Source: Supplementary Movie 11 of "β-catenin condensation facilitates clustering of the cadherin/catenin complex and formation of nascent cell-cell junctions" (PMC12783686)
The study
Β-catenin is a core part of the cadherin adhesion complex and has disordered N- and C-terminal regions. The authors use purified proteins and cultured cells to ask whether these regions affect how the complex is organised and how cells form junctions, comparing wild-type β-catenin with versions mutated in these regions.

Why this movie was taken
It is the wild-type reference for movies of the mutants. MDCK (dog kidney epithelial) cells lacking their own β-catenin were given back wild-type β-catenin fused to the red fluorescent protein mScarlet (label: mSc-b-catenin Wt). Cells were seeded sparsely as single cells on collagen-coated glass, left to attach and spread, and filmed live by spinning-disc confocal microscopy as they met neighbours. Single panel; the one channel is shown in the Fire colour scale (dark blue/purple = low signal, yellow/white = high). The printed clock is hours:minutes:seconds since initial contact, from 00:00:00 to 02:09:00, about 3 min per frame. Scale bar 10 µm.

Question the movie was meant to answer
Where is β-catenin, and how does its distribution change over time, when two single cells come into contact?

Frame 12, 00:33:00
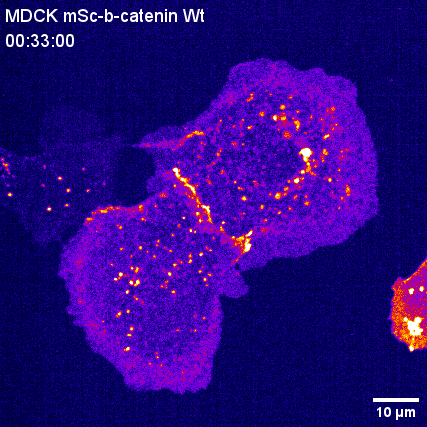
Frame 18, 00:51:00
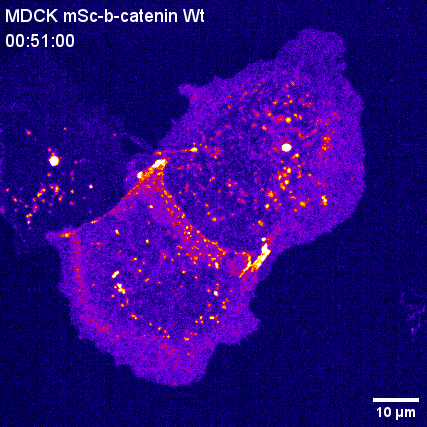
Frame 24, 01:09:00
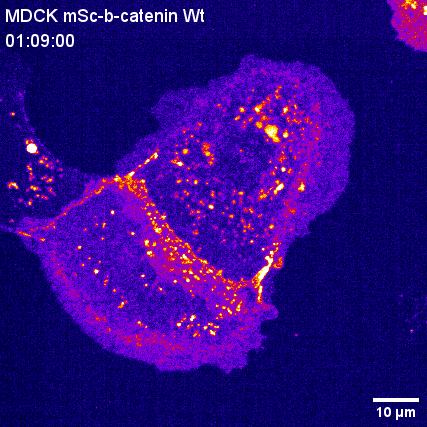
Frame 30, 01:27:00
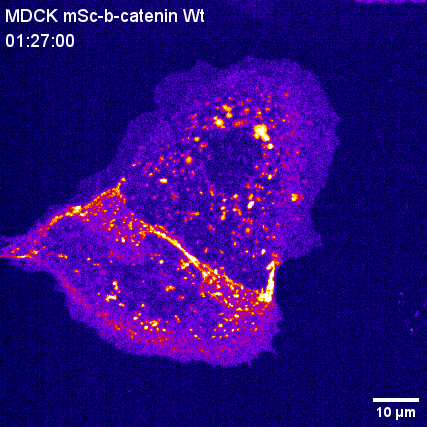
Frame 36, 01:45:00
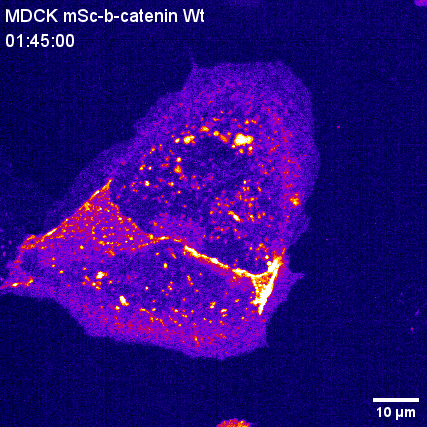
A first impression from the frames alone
Lower cell's lamella slips past its own β-catenin line, and the line may then jump outward to it. Seen: at 57 min a lobe with haze like the lower cell's lies 2–3 µm outside the β-catenin line, over or under the faint cell. At 60 min the line itself appears bowed outward near that place, and it is straighter again by 66 min. Inference: the faint cell has almost no haze, so it acts as a nearly unlabelled partner and the lobe can be assigned to a labelled cell. Between the two large cells this assignment is not possible. The border may advance in steps, with a lamella crossing first, then cadherin–catenin capture at its new edge, then straightening. This is the cleanest support in the movie for true lamella overlap rather than a tilted border.

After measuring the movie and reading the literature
Junction may hop forward to a cell flap
At one border between two kidney cells, a thin flap reached about 3 µm past the glowing adhesion line; 3 minutes later there were two lines and then one farther out, a step known from blood-vessel cells but seen clearly only once here.

The tests that would prove the idea cannot be run here: a second membrane colour, z-stacks and faster frames are all missing. What follows is one clear event at one border.

When two epithelial cells meet, their thin leading edges push and withdraw before a straight adhesion line settles. Here a third, very dim cell borders the lower cell, so material crossing that border is unusually visible.

The observation holds. At 54 min the site is as dark as the dim cell (24). At 57 min a lobe of haze (42.5) reaches 3.3-3.9 µm past the β-catenin line. Debris on the glass does not move. At 60 min two ridges are resolved in 4 of 6 windows across the lobe, at about 0.5-1.0 and 1.6-1.9 µm, and one ridge beside it. At 63 min those windows hold a single strong line at 1.85-2.07 µm, against about 1.0 µm off the lobe; by 66 min the border is straight. The match between the outer ridge and the later line is the main evidence for a hand-over.

Several measurements speak against a true jump. The border also advances steadily where there is no lobe. The line's largest step on the lobe comes as the lobe appears, before any double line. At 60 min the inner ridge is still the brighter in 3 of 4 windows. The outer ridge lies behind a retracting front and could be its fold. The lobe gives only a temporary lead of 0.8-1 µm.

The lobe most likely belongs to the lower cell, because haze inside the line does not rise at 57 min. That it is the cleanest proof of overlap is not supported: its brightness matches one fresh lamella of the lower cell (median 42, range 33-51). Single regions in Movies 15 and 17 sum roughly as two layers and are better evidence. Lobes past the line are clear in 3 of 5 other movies, one wild-type and two of the C-terminal mutant. In the one movie where I tested hand-over, Movie 15, lobes persisted about 9 min without a jump. In this movie a second lobe at 66 min gives a partial repeat with an uncertain owner, and about four other lobes were not resolved.

The source paper mentions dynamic protrusions becoming a linear junction, but Fig. 6 shows this movie only to 24 min and not this border. The sequence resembles junction-based lamellipodia in zebrafish vessels, with a maintained junction, a new distal one and merging; overlapping lamellae are already measured in MDCK cells. It is best filed as a possible epithelial example of a known mechanism.

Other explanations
1) No hand-over: the border advances steadily and the second ridge is the edge or fold of the retracting lobe, which the line overtakes (30%). For: off-lobe advance, larger step before any double line, inner ridge still brighter in 3 of 4 windows, retracting front, weak rim at f20, Movie 15 without a jump. Against: the outer ridge sits 0.8-1 µm inside the edge and is within 0-0.44 µm of the next line; the lead occurs where the lobe was. 2) Lobe belongs to the largest cell (f20 about 10%; f23 about 40%). For: its overlap zone reaches x about 110 by f21 and nearly touches the f23 lobe. Against at f20: no third-layer haze. 3) Faint cell retracted and the lobe filled the gap, no overlap (about 25%; can combine with the others). For: one-layer brightness. Against: the strong line, taken as the adhesion, stayed inside, and no gap is seen. 4) Ruffle of the faint cell (under 5%): needs about 2.7 times its haze above background. 5) Drift, focus or display artefact (under 3%): debris still, change local.

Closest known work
Nearest: PMC6119192 (opened), junction-based lamellipodia in zebrafish endothelium. Same: protrusion from a maintained junction, a new distal junction at its front, transient double junction, old line moved forward to merge, about every 6 min. Differs: endothelial, in vivo, double line seen with ZO1, VE-cadherin diffuse. PMC7815704 (opened): JAIL, 1-5 µm overlapping lamellipodia whose VE-cadherin plaques cluster on retraction; endothelial, triggered where VE-cadherin is weak. PMC8784505 (opened): mosaic-labelled MDCK cells with fluctuating overlap areas; no hand-over in passages read. PMC7140442 (opened): EGF-treated IAR-20 epithelial cells, lamella overlap and remodelling junctions; no double-line step in passages read. PMC10173786 (opened): sub-micron lamellipodia-like folds at MDCK junctions. Left as new: only a possible epithelial example with β-catenin, from one clear event.

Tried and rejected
Phase-correlation drift (possibly locked to fixed-pattern noise; debris used instead). Guided ridge tracing followed its prior, so unguided profile peaks are used. Brightness addition to prove overlap at f20: indecisive, and against the 'cleanest support for overlap' claim. The 'over faint' detector also flags moving puncta, so the lobe count of about 6 is approximate. Correlating lobe width with later advance was dropped: both share the line position, and there are too few events. An earlier inference that overlap is independent of the disordered regions is withdrawn; only cIDR* movies show clear lobes among the mutants, and no comparison of rates was made.

